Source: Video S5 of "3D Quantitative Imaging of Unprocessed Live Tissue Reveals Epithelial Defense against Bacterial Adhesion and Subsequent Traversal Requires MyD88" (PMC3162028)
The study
The authors combine two-photon and confocal microscopy to locate Pseudomonas aeruginosa within the multilayered corneal epithelium of freshly excised, unfixed mouse eyeballs, and study how the epithelium defends itself.

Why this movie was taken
It is a high-magnification time-lapse following bacteria and host cells in the same live sample. The eye is from a transgenic C57BL/6 mouse with membrane-bound CFP. It was blotted with tissue paper so that bacteria can adhere, treated with EGTA (a calcium chelator) for 1 h, washed, then incubated with P. aeruginosa PAO1-GFP for 6 h ex vivo. Cyan: CFP on epithelial cell membranes. Magenta: cytoplasmic NAD(P)H autofluorescence, marking metabolically active cells. Green: GFP bacteria. Single merged panel; the field includes a membrane bleb, a rounded projection from an epithelial cell. 63x water-dipping objective. Frame interval, total duration and scale are not given, and no clock is printed; whether the focal plane stays fixed is not stated.

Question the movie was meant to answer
Where are the bacteria relative to the host cell membranes, and what do the bacteria and the bleb do over time?

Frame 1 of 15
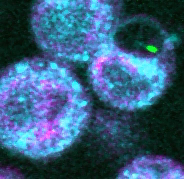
The corneal epithelium is a stratified barrier whose cells are held together by calcium-dependent cadherin adhesions and sealed at the surface by tight junctions. Intact, it normally keeps *Pseudomonas aeruginosa* out. Here blotting helped bacteria adhere and EGTA removed the calcium that cadherins need, so the movie can ask where PAO1 goes once that defence is weakened. The cells fit that state: they are rounded and separated by dark gaps, rather than packed edge to edge. They still hold cytoplasmic NAD(P)H, patchy and strongest around dim centres that are probably nuclei, so they retain some metabolic capacity. CFP marks their edges and many internal spots, probably endomembranes and vesicles.

One cell carries a large bleb, bounded by a thin rim of CFP membrane and nearly empty of NAD(P)H and internal membranes. Blebs generally form when pressure pushes plasma membrane off the actin cortex and fluid fills the pocket; organelles seem to have stayed behind here. A single GFP rod lies within the bleb outline, close to the dense cell body. In other epithelial cells, *P. aeruginosa* uses its type III secretion effector ExoS to induce blebs and live inside them. That may apply here, but one optical section cannot show how the bacterium entered or fully prove enclosure. Its movement relative to the rim will be the test.

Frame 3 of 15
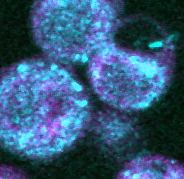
The bacterium is mobile inside the bleb pocket: it first shifts away from the dense cell body by about three-quarters of its own length while swinging its long axis, then drops partway back and turns almost level. Such turning suggests a fluid interior with little to grip the rod, consistent with a bleb emptied of organelles. In cultured corneal epithelial cells, *P. aeruginosa* swims inside blebs of this kind, which lack cytoskeletal structures (PMC6703432). Here it could be using its flagellum or just being jostled by Brownian motion; with no frame interval, speed cannot separate them. It stays inside the rim, which supports enclosure but does not yet prove it.

The rod now shows in the CFP channel, with no extra GFP signal that can be told apart, the reverse of frame 1. Most likely this is GFP bleed-through recorded at a different moment from the GFP scan, rather than a host membrane coat. A fainter patch deeper in the pocket could be membrane or a second, out-of-focus bacterium.

The bleb keeps its size and attachment, so it is neither visibly growing nor retracting over this interval. NAD(P)H around the host cell's probable nucleus looks weaker, and the nuclear outline is less distinct; a small focus shift or bleaching could explain this, so it is not yet evidence of metabolic decline.

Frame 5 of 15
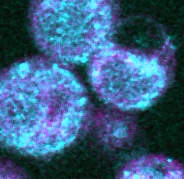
The bacterium keeps moving within the bleb's space and probably swims or tumbles in depth as well as across the section. Its GFP is next seen as a compact spot near the middle of the pocket, as a rod might look end-on or part-way out of focus, and then only a faint haze remains. The rim shows no visible gap, so leaving the optical plane is more likely than escape or lysis, though neither is excluded.

The compact spot has GFP but almost no CFP-channel signal, as in frame 1 and opposite to the rod in between. This fits channels scanned at different moments, with the bacterium moving in and out of the section between them.

The bleb stays attached and about the same size, so losing sight of the bacterium is not accompanied by collapse. Its rim looks fainter, while the small neighbouring cell shows a clearer NAD(P)H-rich border around membrane, which fits a small shift in focus or cell height. The epithelial cells still hold NAD(P)H, with no clear metabolic loss.

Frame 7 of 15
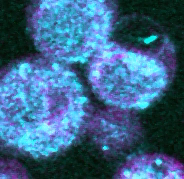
The bacterium is still in the bleb: a rod comes back into view inside the same pocket, first nearly level on the side toward the cytoplasm-bearing flank, then tilted with little net travel. Its return argues that it had drifted or swum out of the optical section rather than lysed or escaped, assuming it is the same cell. This strengthens the case for enclosure, since the rod keeps reappearing within a rim that shows no clear break, though a gap above or below the plane remains possible.

The rod is again recorded in the CFP channel, with no distinguishable extra GFP, so its identity as the bacterium rests on shape, movement and place. The faint patch beside its inner end could be a second, out-of-focus bacterium or membrane.

The bleb's outer outline holds, but the NAD(P)H-free pocket inside it has begun to shrink, by about a fifth. Cytoplasm may be starting to enter from the cell body, or the section may be shifting. The host cells keep their NAD(P)H. A bright spot at the small neighbouring cell's edge could be a vesicle or an end-on bacterium.

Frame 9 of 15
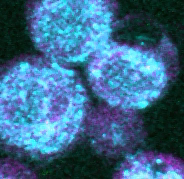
The dense cell body is starting to push into the bleb: its border facing the pocket advances by roughly a third of the bacterium's length while its opposite border stays put, so its concave edge flattens. Weak NAD(P)H extends into the lower pocket, although the bleb's outer rim holds its place. Cytoplasm could be moving back into the bleb base, or the section could be sliding to a level where the body is wider.

The bacterium is still reorienting inside the bleb and again seems to be leaving the optical section. Its rod first swings to the opposite tilt with little net travel, then dims to a faint, nearly level streak in the same part of the pocket, as expected if it is out of focus or moved during the scan. Repeated turning without lasting progress fits a motile cell confined in a fluid pocket, but Brownian tumbling could do the same.

A separate small spot now lies between the streak and the dense cell body. It could be a second bacterium end-on, or a host vesicle.

The bleb remains attached, and its flank, which carries weak NAD(P)H and CFP, reaches slightly farther out. Spots in the small neighbouring cell change position between frames, so they may be mobile vesicles or bacteria crossing the plane. NAD(P)H persists in the host cells.

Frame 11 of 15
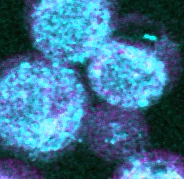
The bacterium returns to the optical section inside the bleb, a second disappearance and return that again favours movement in depth over lysis or escape. Its signal first spreads into a very faint haze, then reappears in the CFP channel as a sharp, nearly level rod close to the cytoplasm-containing flank, only a short way from where it faded. If it is the same cell, it keeps moving through a fluid pocket without leaving it, as a bacterium trapped by membrane would. The rod's slight kink could be movement during the scan or a division site; one frame cannot tell.

The small spot beside the dense cell body has gone, so it remains unclear whether it was a second bacterium or a vesicle.

The bleb stays attached while its empty space narrows from both sides, the NAD(P)H-free pocket losing about a third of its area. Its rim becomes broader and gains NAD(P)H and CFP, the cell body edges farther in, and the flank reaches a little farther out. This could be cytoplasm spreading under the bleb membrane, though focus drift would look similar. NAD(P)H in the large cells holds steady; it only looks weaker beside CFP because the CFP signal has risen, so there is no evidence of metabolic decline.

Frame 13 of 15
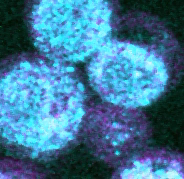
The bacterium fades from the optical section a third time, still inside the bleb. Its sharp rod first becomes a faint, level streak in nearly the same place, then only diffuse haze remains in the pocket. Fading in place without a burst of motion toward the rim, after two earlier returns, again suggests movement in depth. Lysis or exit above or below the plane remains possible until it returns.

The bleb's border is now broader, with more NAD(P)H and small CFP spots on its outer flank, and the empty pocket is down to about a third of its starting area. Host cytoplasm and vesicles may be flowing into the bleb. Ordinary retraction would look different: in other cells an actin cortex reforms under the bleb membrane and pulls the outline inward (PMC4632591), whereas this outline stays out. The small neighbouring cell also looks wider, so a focus shift remains a real alternative; against a large one, the dense cell bodies hold their positions and their far borders barely change. Either way, the pocket itself is not inflating.

Spots in the small neighbouring cell again change position, and one appears near its far edge; vesicles or bacteria remain possible. NAD(P)H persists in the epithelial cells.

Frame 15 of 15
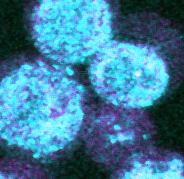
The bacterium briefly returns inside the bleb, then is lost from view as the movie ends. Its GFP reappears as a small, weak spot beside the dense cell body, perhaps a rod seen end-on or partly out of focus, and is then gone, so its final position is unknown. A new small CFP-channel spot at the bleb's outer margin in the last frame could be a vesicle or a bacterium. The movie shows repeated movement within the bleb outline and no visible exit, but it does not prove complete enclosure.

The once-dark pocket has almost vanished: diffuse, weak NAD(P)H and CFP now cover it, the thin rim can no longer be picked out, and the cell body that first cupped the bleb is a rounded oval. Cytoplasm could have refilled the bleb while its outer outline stayed extended. A shifted section could also do this by cutting through cap cytoplasm, since the small neighbouring cell broadens and the bleb's own cell shows a clearer, probably nuclear, centre. The dense bodies' steady positions and nearly unchanged areas argue against a large shift, but one plane cannot decide, and drift may have contributed to the bacterium's fading.

In the small neighbour, the two brightest CFP spots largely hold their places beside a growing central patch, favouring endomembranes over swimming bacteria; a new peripheral spot remains ambiguous. Host NAD(P)H persists.

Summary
Corneal epithelial cells normally form a sealed barrier to *P. aeruginosa*. After blotting and EGTA, the cells here are rounded and partly separated, yet they keep NAD(P)H throughout. No clock is given, so times are frame numbers.

One cell carries a bleb: membrane lifted from a dense cell body around a pocket nearly empty of organelles. In frame 1 a GFP rod lies inside its outline. The rod shifts and turns by frame 3, becomes a faint haze by 5, is back by 7, fades around 9, is sharp again at 11, fades by 13, and reappears as a weak spot in 14 before being lost at 15. These returns favour a bacterium moving through the optical section over one that lysed, assuming it is the same cell. The rod shows in GFP in frames 1 and 4 (weakly in 14) and otherwise in the CFP channel, as bleed-through scanned at different moments would give. Swimming, Brownian motion and focus drift could all contribute.

The bleb stays attached without bursting, and its outer outline does not retract. From about frame 7 its empty pocket shrinks steadily: the dense cell body advances from one side and the rim thickens with NAD(P)H and CFP from the other, until almost no dark pocket is left at frame 15. This is either cytoplasmic refilling or a slowly shifting section.

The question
Partly answered. The bacterium lies within the bleb's membrane outline, outside the dense cell body, most convincingly in frame 1, where the rim is clear, and again in frames 7 and 11. It repeatedly changes position and tilt, disappears and returns, with no visible exit. The bleb persists while its pocket closes (frames 7–15) and its flank broadens.

The movie does not prove complete enclosure, because the pocket could open above or below the section. It also does not show entry, whether the bacterium caused the bleb, or its final fate.

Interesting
1. The bacterium turns repeatedly with little net travel. The pocket may be fluid enough for confined swimming, as reported for blebs of cultured corneal cells (PMC6703432); moderately sure of mobility, unsure of its cause. Fast volumetric imaging of wild-type and paralysed-flagellum (*motAB motCD*) bacteria would separate swimming from Brownian motion.

2. The pocket loses nearly all its NAD(P)H-free area while the dense body changes from a cup to an oval, and CFP-poor, NAD(P)H-bearing margins widen on several cells. Cytoplasm may be entering broad blebs as cells swell; steady dense bodies argue against a large focus shift, but drift is not excluded; low confidence. Z-stacks with an actin reporter and a volume dye, comparing EGTA alone, wild-type and *exoS* mutant bacteria, would test swelling and bacterial causation.

3. CFP signal climbs in the large cells while their NAD(P)H, after an early dimming of its brightest patches between frames 1 and 2, stays level. The falling NAD(P)H-to-CFP ratio is therefore not evidence of lasting metabolic loss. More membrane entering the plane, focus or detector settings could raise CFP; low confidence in the cause. NAD(P)H lifetime imaging with a viability dye, in uninfected eyes under matched illumination, would report metabolism directly.

